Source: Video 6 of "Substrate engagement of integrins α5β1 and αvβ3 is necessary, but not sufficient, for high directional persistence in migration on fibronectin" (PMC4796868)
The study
The authors plate fibroblasts on surfaces coated with one of two extracellular matrix proteins, fibronectin or vitronectin, and compare how the cells adhere, organise their cytoskeleton and migrate, and what the integrins α5β1 and αvβ3 contribute.

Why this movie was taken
It is part of the description of lamellipodia dynamics on the two coatings; a companion movie shows vitronectin. A wild-type REF52 rat embryonic fibroblast, with no inhibitor mentioned, sits on glass coated with 10 µg/ml fibronectin, in medium with 10% serum at 37 °C. Imaging is phase contrast (63x oil objective), so there is no fluorescent marker. The right panel shows the whole cell; the left panel appears to be an enlarged view of the cell edge at the left of that panel. The first frame is about 5 h after seeding. The printed clock is min:sec and runs from 00:00 to 10:00 over 61 frames (about 10 s apart). Scale bar 10 µm (right panel).

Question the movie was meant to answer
Where around the cell does the edge protrude and retract on fibronectin, and how does it move over time?

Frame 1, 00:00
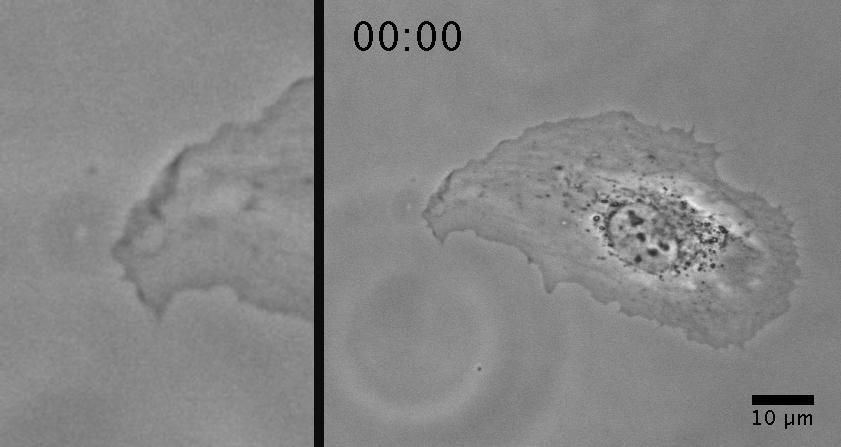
This REF52 fibroblast, about five hours after seeding, is well spread and gripping fibronectin, with an elongated body roughly 60 µm long. In fibroblasts generally, α5β1 and αvβ3 integrins bind fibronectin and couple it through adhesion proteins to actin. Arp2/3-driven branched actin assembly pushes the thin lamellipodium outward, while myosin II pulls on the actin behind it; the edge advances where polymerization outpaces rearward flow and withdraws where adhesion or assembly fails. The movie asks where that balance tips around this cell on fibronectin, for comparison with vitronectin.

The nucleus, with dense nucleoli, sits toward the broad end among granules and vesicles in the thickest cytoplasm, and a flat lamella tapers away from it to a narrow tip. Faint streaks along the lamella are probably stress fibres. The margin bows inward between small points, most clearly beside the tip, as expected of a contractile edge held at discrete adhesions, though phase contrast shows neither integrins nor adhesions. At the tip a phase-dense band lines the edge, so the membrane there is thicker, probably a ruffle or a lamellipodium folding upward. The cell looks polarized, but one frame cannot show which end leads or whether the tip is protruding or retracting.

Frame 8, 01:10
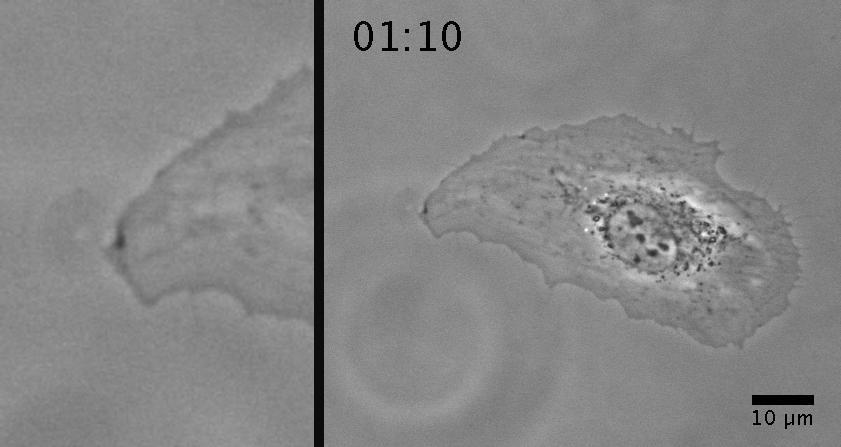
The fibroblast's narrow end is cycling its edge without gaining ground: the tip stays within about a micrometre of its starting place, while the membrane along it thickens and thins from one 10 s frame to the next. The phase-dense band breaks up within about 20 s into short patches at the tip and on the adjoining flank. A new band builds at the tip from about 00:50 and compacts into a small dense spot by 01:10. This supports a ruffle over a fixed thickening. Probably, short bursts of actin assembly push out lamellipodium that lifts or folds back where it fails to anchor.

Ruffling is not limited to the tip. Along the upper margin a dense band appears from about 00:20 and slides some 8 µm toward the tip by 01:10, roughly 10 µm/min, fragmenting on the way; this looks like folding that spreads sideways along the edge.

Beside the tip, the lower corner has shortened by roughly 1 µm and become blunter, consistent with myosin pull or a weakened attachment. A hair-like projection, either a filopodium or a retraction fibre, appears briefly on the opposite flank. The nucleus has moved by about 0.1 µm at most, so edge activity is not yet locomotion, and the leading end remains undecided.

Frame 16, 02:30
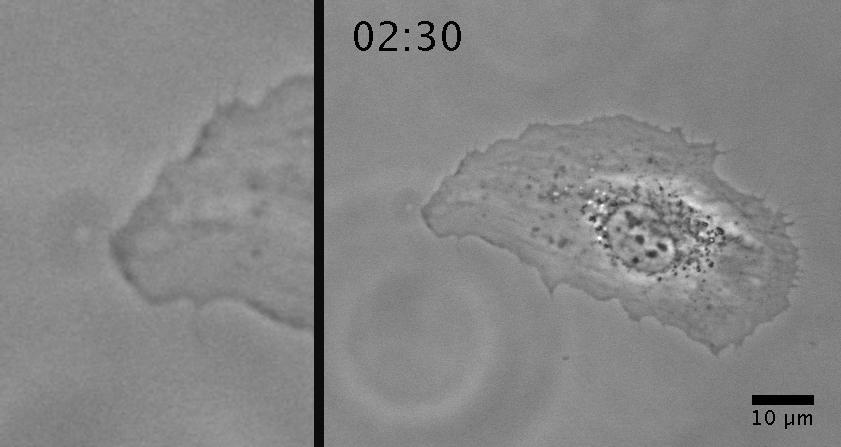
The fibroblast's protrusive activity spreads from the tip along the upper flank, where the edge now gains a little ground. The dense spot gives way by 01:20 to a band along the adjoining flank. By 01:40 the tip has swollen into a blunt, thin lobe; scalloped lobes then line the flank, and by 02:30 a shoulder farther from the tip has advanced by about 1 µm. Dense patches shift away from the tip from 01:10 to 01:40, and a fresh set does so along mid-flank from 02:10 to 02:30. That suggests actin assembly or folding that travels sideways, but with restarts and in the opposite direction to the earlier upper-margin band; separate bursts could look similar at this sampling.

The tip itself narrows again with almost no net advance, so its lobe was probably not stabilized by lasting adhesion. On the opposite flank, membrane partly fills the concave bay beside the lower corner, and a thin fibre remains there.

The nucleus has begun to creep, now about 0.4 µm from its start and mainly toward the narrow end, while fine fibres line the far margin of the broad end. Both would fit a cell starting to move narrow end first, though the shift is still small and protrusion remains brief and spread over several sites.

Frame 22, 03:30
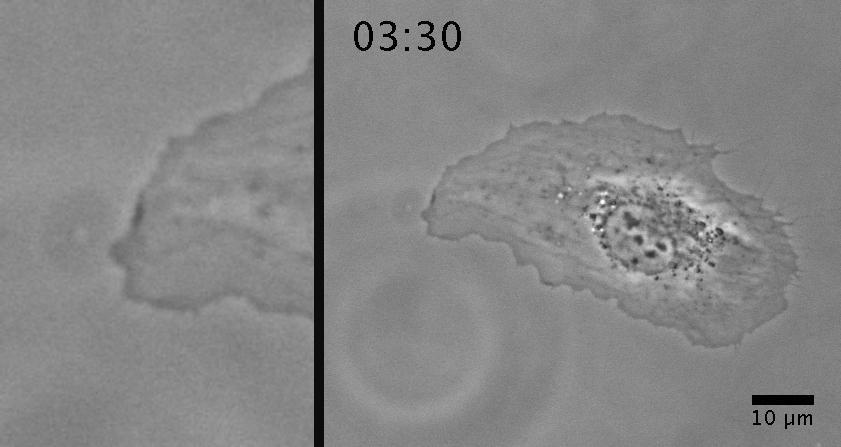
The fibroblast now keeps ground beside its tip: the upper flank pushes forward by roughly 1.5 µm, filling the gap below the shoulder. The notch between them moves mainly outward from 02:30 to 02:50, then flattens, so this stretch fills in place more than it spreads sideways. The older shoulder stops advancing, while a stretch still farther back pushes out by nearly 2 µm. Probably, actin assembly outruns retraction at several neighbouring sites at once.

The tip itself only fluctuates. A dense ruffle-like band appears at 03:10, then splits into patches, leaving a small knob at the original position while the edge on both sides has broadened. On the lower flank, membrane fills out around the former fibre and advances locally by about 1 µm, so the fibre may have served as an anchored guide.

Along the body's lower margin, pointed projections shorten into rounder contours, consistent with release or tension pulling them in. The nucleus, about 0.5 µm from its start, advances by only 0.1-0.2 µm here, so edge reshaping still dominates over movement of the cell body.

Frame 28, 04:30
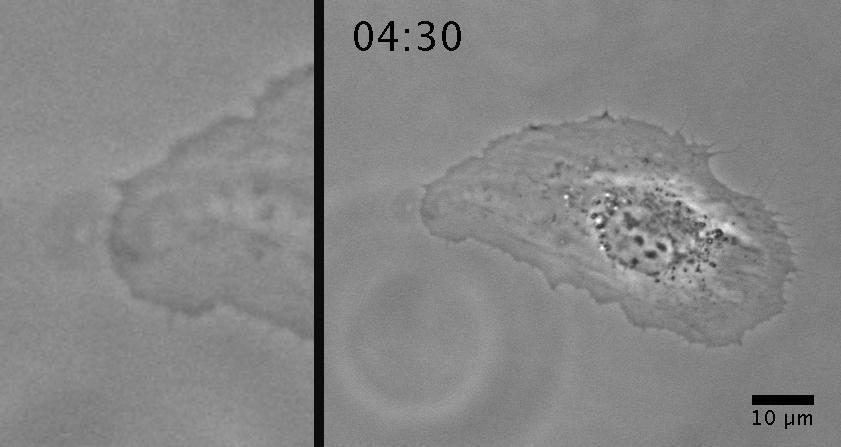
The fibroblast broadens its tip into a rounded lamellipodium: thin membrane fills the angle between the old knob and the upper-flank shoulder, advancing about 2 µm sideways, while the front-most point hardly moves. The dense knob spreads into a smooth lobe by 03:50. After a brief dense patch at 04:00, a diffuse dense zone remains just behind the margin through 04:20-04:30. This fits a ruffle left behind or carried rearward by actin flow while fresh assembly extends the edge, probably with enough adhesion to hold this lobe longer than earlier ones.

The upper flank farther back switches phase: a strong dense band appears at 04:00, breaks up, and leaves a notched margin withdrawn by about 1 µm in places, so part of the earlier gain there was temporary. This suggests ruffling without anchorage, followed by pull-back. The lower flank instead advances by 0.5-1.5 µm, flattening its concave bay.

At the opposite end, parts of the broad end's far margin draw in by 0.5-1 µm between fine fibres, while its lower margin starts to push out. The nucleus pauses. One end protruding as the other withdraws suggests that a front and a rear are beginning to separate.

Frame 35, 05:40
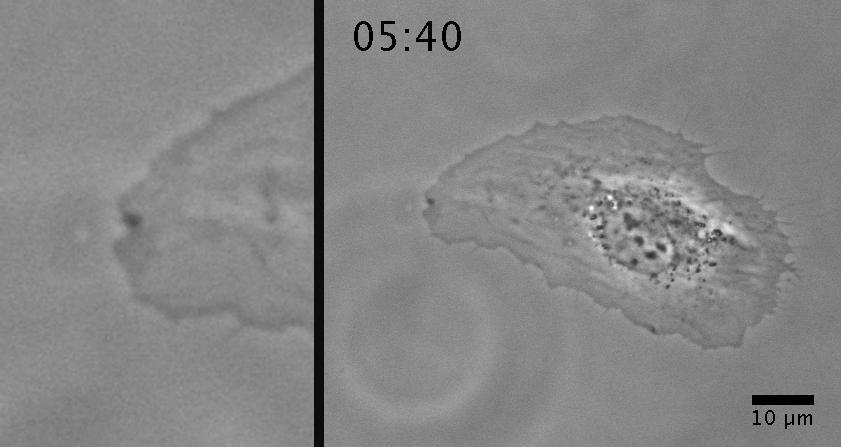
The fibroblast loses part of its newly built tip lobe: the corner joining the upper flank pulls back by 1.5-2 µm, mostly within about 30 s. The collapse coincides with ruffling. A dense band forms at the tip by 04:50, and by 05:00 it runs along the withdrawing flank as a continuous line, which fits poorly anchored lamellipodium lifting and being drawn back by actin flow and myosin tension. The adhesion I inferred for this lobe was therefore short-lived, at least on that side.

Protrusion and ruffling then restart. A second band lines the lower side of the tip at 05:20, splits into patches and leaves one compact spot in a notch by 05:40, with a thin lobe beside it. The band-to-spot sequence recurs, but without a regular period. In other REF52 cells on fibronectin, edges protrude for 38±30 s and retract for 28±21 s, and blocking myosin light chain kinase stops the cycling (PMC4167701), so both this pace and its irregularity are expected.

The front-most point is essentially where it was, and the upper flank farther back fills its notch by about 1 µm. The far margin of the broad end withdraws by a further 0.4-1.4 µm, lengthening the exposed fibres, which are therefore probably retraction fibres; its lower margin gains about 0.7 µm. The nucleus still pauses.

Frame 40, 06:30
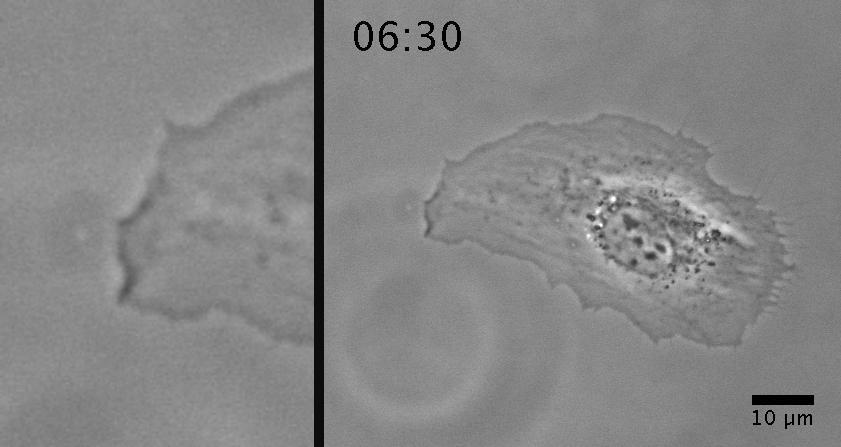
The fibroblast rebuilds the corner it lost around 05:00: the upper side of the tip pushes out by about 1 µm by 06:10 and nearly 2 µm at the corner by 06:30, and the narrow end becomes a blunt, squared front. The compact spot fades as a smooth lobe with a diffuse dense zone fills in below it by 06:00, probably renewed actin assembly under thickened membrane.

That front then ruffles. Separate patches appear at the tip and on the flank by 06:20, and by 06:30 a dense band lines almost the whole front as its centre draws back by up to 1 µm. The margin now bows inward between two pointed corners, suggesting that they remain anchored while the unanchored stretch lifts and is pulled back.

The far margin of the broad end withdraws by up to another 1 µm, leaving a comb of short fibres, and shows no ruffling of its own. Its lower margin gains about 0.6 µm, and the nucleus resumes its creep, about 0.75 µm from its start. The narrow end therefore looks increasingly like the front of a slowly polarizing cell, although its front-most point has not advanced.

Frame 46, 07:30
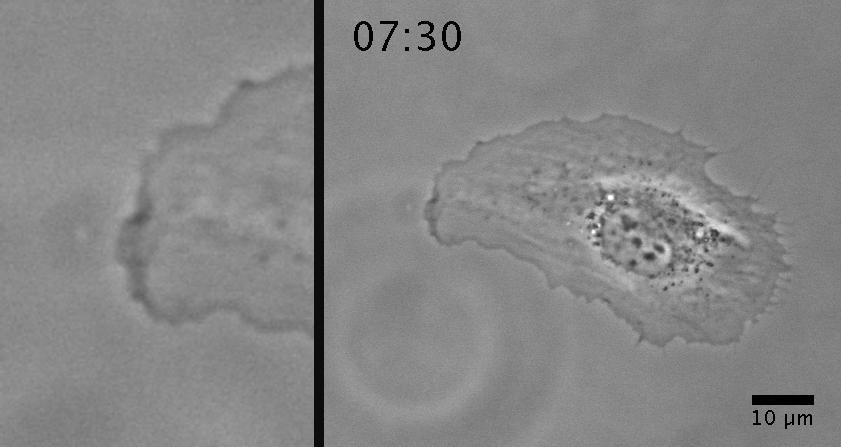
The fibroblast runs one full protrusion-ruffle cycle at its tip. As the dense band breaks up, a small lobe pushes past it by 06:50 and swells into a smooth, rounded front about 1 µm farther out by 07:10, with a diffuse dense zone behind its margin. This looks like fresh actin assembly beneath or ahead of the old ruffle, with thickened membrane left behind. By 07:20 a sharp band lines the front as it draws back, and by 07:30 a new lobe bulges past that band. The forward gain is largely lost.

The two pointed corners I called anchored do not last: the upper recedes by about 1 µm by 06:50, and the lower is rounded away by 07:10, so any adhesions there released or were overtaken quickly. The front's upper side fills by about 1 µm and a stepped shoulder forms farther back.

The broad end's lower margin is also protrusive: one lobe advances about 1.5 µm in this minute, and nearer the tip a dense band ruffles around 06:50-07:00. It gains more steadily than the tip, perhaps because it anchors better. The far margin largely pauses. The nucleus has now crept about 1 µm from its start, toward the narrow end and this lower margin, so the body follows the protruding sides.

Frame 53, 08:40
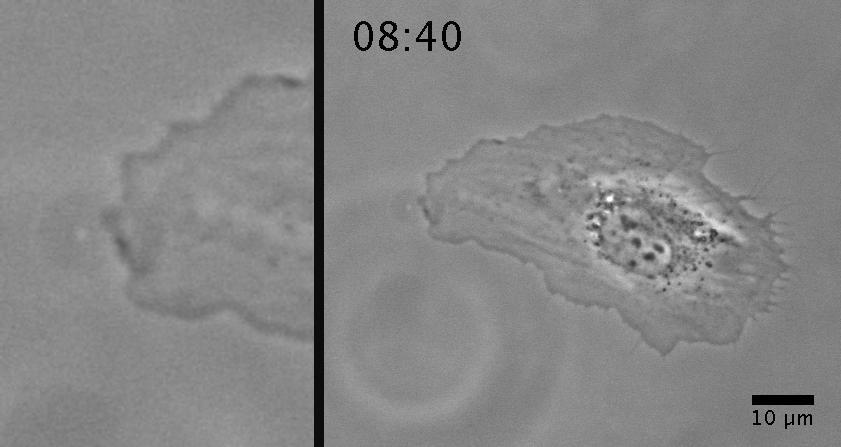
The fibroblast replaces one ruffle with a new protrusion and broadens its tip. From 07:30 to 07:50 a dense patch moves about 1.3 µm inward from the margin, roughly 4 µm/min, then fades, while a smooth front forms ahead of it. This is the clearest support so far for a ruffle travelling rearward, at a speed plausible for actin flow, although folded membrane settling back could look similar. A diffuse dense zone then sits behind the front until about 08:20. A new patch appears on the margin at 08:30 and lengthens into a band by 08:40, with the edge just below it drawn back by about 1 µm. The front's upper corner advances about 2 µm, and the front-most point about 1 µm, though this may again be temporary.

Other ruffles travel along the edge. On the lower flank a band slides nearly 4 µm away from the tip between 07:40 and 08:10; on the upper margin another moves toward the tip from 07:50, at about 8 µm/min, as the margin there withdraws. Motion in both directions fits local folding or assembly spreading to neighbouring edge.

At the broad end, the lower lobe gains another 1.4 µm, while the upper part of the far margin draws in between fibres whose outer ends stay fixed. These are probably retraction fibres. The nucleus hardly moves in this interval.

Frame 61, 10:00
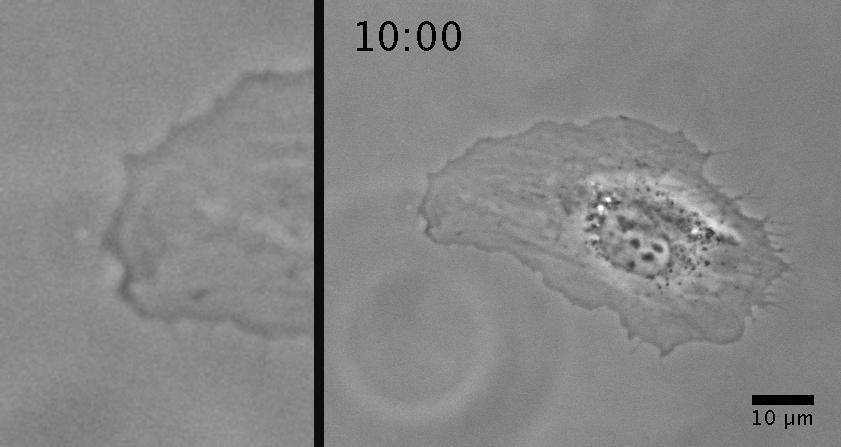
The fibroblast completes another protrusion-ruffle cycle at its tip and ends the ten minutes polarized and creeping narrow end first. The band fades after 08:50, and a smooth rounded lobe with a diffuse dense zone fills the front at 09:10-09:20. The front becomes pointed by 09:50, and by 10:00 a dense band lines an indented stretch below the point. Actin assembly here probably keeps outpacing anchorage, so the front-most point has gained only about 0.6 µm since the start.

A dense spot detaches from the lower flank and drifts at roughly 1 µm/min, mainly back toward the cell body, ending about 1.5 µm inside the margin. It may be a ruffle remnant or vesicle; if carried by actin, it reports slower flow than the earlier patch. A fine spike, about 2 µm long, projects from the upper flank at 09:30-09:50 without clear retraction, so it is probably a filopodium; it is gone by 10:00.

The lower broad-end lobe stops advancing, while the far margin withdraws further between its fibres, 2-4 µm behind its first position over much of its length. The nucleus has moved about 1.2 µm in ten minutes, some 0.85 µm of it toward the narrow end. On fibronectin this cell protrudes and retracts in cycles at its front while its opposite end steadily draws in.

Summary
This REF52 fibroblast cycles its edge for ten minutes while creeping slowly with its narrow end in front. Actin assembly probably extends thin lamellipodia, which persist where they adhere and otherwise lift into ruffles, seen as phase-dense bands, or are pulled back by actin flow and myosin tension. The movie shows the membrane changes but not these molecules. The narrow end cycles repeatedly: its lobe broadens by 04:30, collapses partly around 05:00, rebuilds by 06:30 as it ruffles, and protrudes again by 07:10, 09:10 and between. Its front-most point gains only about 0.6 µm net, but its upper side advances 2-3 µm and its lower bay fills by nearly 2 µm. Part of the broad end's lower margin advances more steadily, 4-5 µm between about 03:30 and 08:40. From about 03:00-04:00 the broad end's far margin withdraws, 2-4 µm over much of its length by the end, between fine fibres whose outer ends stay fixed. The nucleus moves about 1.2 µm, some 0.85 µm of it toward the narrow end and the rest toward the advancing lower margin.

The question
The movie answers it for this cell. Cycles of protrusion and ruffling are concentrated at the narrow end and the margins flanking it (02:30, 05:40, 07:30, 10:00), whereas the opposite end mostly withdraws and shows almost no dense ruffles. With the nuclear creep, this identifies a front and a rear. The localization is not absolute: the upper margin well behind the tip ruffles (00:20-01:10, 07:50-08:50), and the lower broad-end margin protrudes. At the tip, bursts are unevenly spaced, last tens of seconds and move the edge about 1-2 µm, as reported for other REF52 cells on fibronectin (38±30 s protrusion, 28±21 s retraction, about 1.3 µm each way; PMC4167701). They largely cancel at the front-most point while widening this end. A non-protruding rear with the nucleus near it is typical of polarizing fibroblasts (PMC7463699). The movie cannot identify the responsible integrin, show how typical this cell is, or by itself establish a difference from vitronectin; the single vitronectin cell in the companion movie forms larger folds along several margins. Kymographs around the whole edge of many cells on both coatings would test that.

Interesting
First, a dense patch moves inward about 1.3 µm between 07:30 and 07:50 while new edge forms ahead of it. It could be a ruffle carried by actin flow, leaving assembly to restart in front. I am moderately sure it moves, less sure why. Actin speckle imaging beside phase contrast would test this.

Second, ruffles travel along the edge at roughly 7-10 µm/min: toward the tip on the upper margin (00:20-01:10, 07:50-08:50) and away from it on the lower flank (07:40-08:10). Confidence in the movement is moderate to high. The cause could be a laterally spreading wave of Rac or Arp2/3 activity, or a mechanical fold that pulls up its neighbour. Faster imaging of an Arp2/3 or Rac reporter, with edge-velocity maps, would separate them.

Third, the fine fibres lengthen as the far margin withdraws (04:00-10:00) and their outer ends do not move. They are probably retraction fibres, implying that small adhesions outlast the lamella; some may be filopodia. Confidence is moderate to high. Imaging paxillin with α5 or β3 integrin would show which adhesions hold them, and longer tracking would show whether the direction persists.

